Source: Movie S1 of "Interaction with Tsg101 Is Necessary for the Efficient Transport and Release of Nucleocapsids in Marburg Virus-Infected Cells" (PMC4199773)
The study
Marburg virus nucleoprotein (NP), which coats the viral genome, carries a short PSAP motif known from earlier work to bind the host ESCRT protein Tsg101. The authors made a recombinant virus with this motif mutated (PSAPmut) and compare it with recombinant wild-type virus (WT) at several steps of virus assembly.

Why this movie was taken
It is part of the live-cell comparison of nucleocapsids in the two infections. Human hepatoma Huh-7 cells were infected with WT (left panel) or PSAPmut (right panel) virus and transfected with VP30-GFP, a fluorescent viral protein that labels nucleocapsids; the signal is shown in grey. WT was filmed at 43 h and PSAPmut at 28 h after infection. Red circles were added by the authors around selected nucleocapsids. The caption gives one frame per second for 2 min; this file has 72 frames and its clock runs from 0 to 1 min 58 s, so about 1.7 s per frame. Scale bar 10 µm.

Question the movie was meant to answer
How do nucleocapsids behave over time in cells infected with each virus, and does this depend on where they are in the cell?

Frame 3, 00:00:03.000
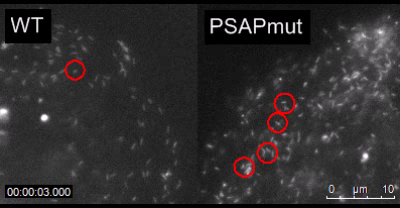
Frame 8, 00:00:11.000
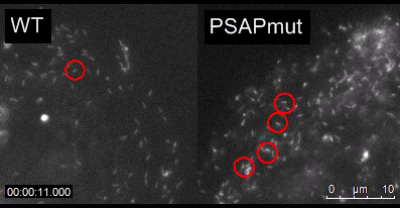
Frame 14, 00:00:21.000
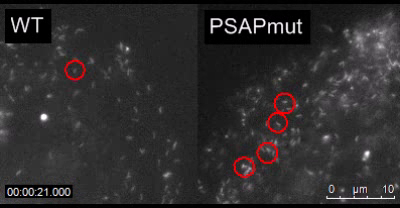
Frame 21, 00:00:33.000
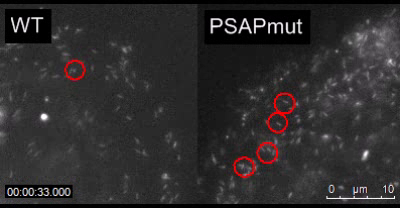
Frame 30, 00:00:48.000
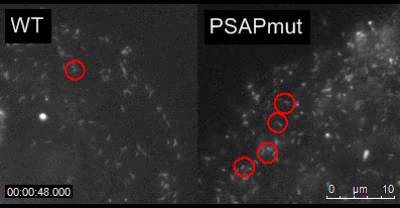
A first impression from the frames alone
A wavy chain of PSAPmut nucleocapsids folds into a tangle, briefly looks like a small ring, and condenses into one compact bright focus. Seen: at about 3-6 s, rods form a winding chain about 3 µm long. By 9-13 s it is a curled, brighter tangle. At about 26 s it looks like a ring roughly 1 µm across. By 29 s it is a compact bright spot, which holds its place for about 20-25 s and then weakens by about 56-59 s. The earlier notes describe a different interior spot and miss this sequence. Inference: rods may be captured on the surface of a small organelle or vesicle, be drawn together by collapsing actin, or cluster through NP/VP35/VP30 contacts into a small re-formed inclusion. Reversible clustering of rods already released into the cytoplasm is not part of the simple route from inclusion to membrane. Chance overlap in a dense area and rods turning end-on remain possible.

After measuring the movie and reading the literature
Virus rods bunch into a spot, then loosen
In one mutant-infected cell, several rod-shaped Marburg virus nucleocapsids appear to gather over about 30 seconds into one bright spot and then loosen into separate rods; whether they actually touch is untested, and a looser, less complete gathering is visible in the single wild-type cell.

The missing tests come first. No chance rate could be obtained, because the random-rod simulation returned nothing. No depth information or marker for actin or membrane exists. A comparison of light redistribution was run and did not favour real attachment: the event overlaps ordinary foci of the same panel.

What is seen is one full sequence in the one PSAPmut cell filmed. Marburg nucleocapsids are rods about 1 µm long that leave inclusions and move on actin. At 3-5 s a winding line of rods is present, traced at 4.1 µm rather than the reader's 3 µm. It folds over about ten seconds while light in a fixed box hardly changes and its spread shrinks from 1.46 to 1.18 µm. It then spreads again, touches the field edge and gains light, so the later spot need not contain the same rods. A ring about 1.2 µm wide lasts about two frames. A compact spot follows, in place for about 22 s with a flat core total. It holds four to five times the light of a median isolated object, but only 1.1-1.5 times the 90th percentile. The spot then opens into at least three rods; light within 1.35 µm falls 18%, more than the 8% field fade, as some leaves.

This makes bleaching, focus or one rod turning on end unlikely. It does not exclude unrelated rods crossing at different depths: the spot beats its dense neighbourhood by only 10-30%, and other places in the panel are brighter.

The one WT cell shows a partial look-alike: a line of rods, a bright spot at about 16-23 s, then a looser group. It has no ring, an incomplete dispersal, and no transfer of light to its surroundings. Clustering therefore cannot be called mutant-specific, nor shown to be independent of the motif. The other three movies cannot test it.

My preferred reading is a short traffic jam of separately moving rods, at about 0.5; chance overlap stands at 0.3. The cause is untested. The authors' 10 min projection of this field, Fig 8C, has an unmarked knot at this place, but it may be the event itself.

The paper reports accumulation and immobility, not gathering and release. The nearest other paper opened, PMC7407605, filters out particle aggregations before tracking. What remains new is the time course of one event. The original Marburg transport paper could not be read.

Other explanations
1. Chance overlap of unrelated rods at different depths (about 0.3). For: crowded 2D image, rods exchanged at f11-17, redistribution ratios ordinary, margin over the local zone only 10-30%. Against: stays in place about 22 s with a smooth approach and departure. Not excluded; the chance simulation failed.
2. Rods on a vesicle or organelle (about 0.08). For: ring at f17-18. Against: lasts about two frames; another ring-like shape nearby. No marker, so untested.
3. Small re-formed inclusion (about 0.05). Against: rods emerge within about 20-30 s.
4. One rod turning end-on (about 0.04). Against: several rods emerge and the total is well above the median isolated object; its size is not decisive against the brightest isolated objects (90th percentile 2689 against 3000-4060).
5. Focus, bleaching, scaling or repeated frames (about 0.03). Against: local, unsaturated rise while the field fades and sharpness declines smoothly; no repeated frames.

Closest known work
Nearest opened: PMC7407605 (opened by keyword passages), Ebola nucleocapsid-like structures; Methods say particle aggregations were filtered out before tracking. Same: aggregates are known in such movies. Left as new: the time course of one gathering and loosening in live Marburg infection.
PMC4199773 (source, opened): static accumulations and immobile nucleocapsids; no gathering and release over seconds in the passages read.
PMC9333320 (opened by keyword passages): review; actin tails, 100-400 nm/s; no such event in those passages.
PMC12886712, PMC6923871, PMC12428937 (opened by keyword passages) and PMC12607913 (opened, no keyword match): transport and transfer; no matching clustering returned.
PMC3217011 (opened by keyword passages): dense clusters of truncated NP helices in vitro only.
PMC5498545 (abstract opening only): rabies nucleocapsids leave Negri bodies and may form secondary factories, on microtubules.
Not read: the original Marburg transport paper (source reference 26), which did not come up in the search. This limits any claim of newness.

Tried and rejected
- Light redistribution as proof of attachment: came out against, ratios ordinary.
- Single continuous condensation of the same rods: not supported, re-spreading and net gain at f11-17.
- Mutant-specific clustering, or independence from the motif: neither can be claimed from one cell each.
- WT event as a full repeat: narrowed to a partial look-alike.
- Brightest place in the panel: false; only locally brightest.
- Fig 8C knot as independent evidence of a track crossing: rejected, it may be the event itself.
- End-on rod, focus, bleaching, saturation, repeated frames: unlikely.
- Failed scripts: a check (rerun as 18) and a check (random-rod simulation and detailed WT trace; no calls left to rerun).
- Absolute sums depend on background (r=9 totals roughly double with the annulus background); the time course does not.

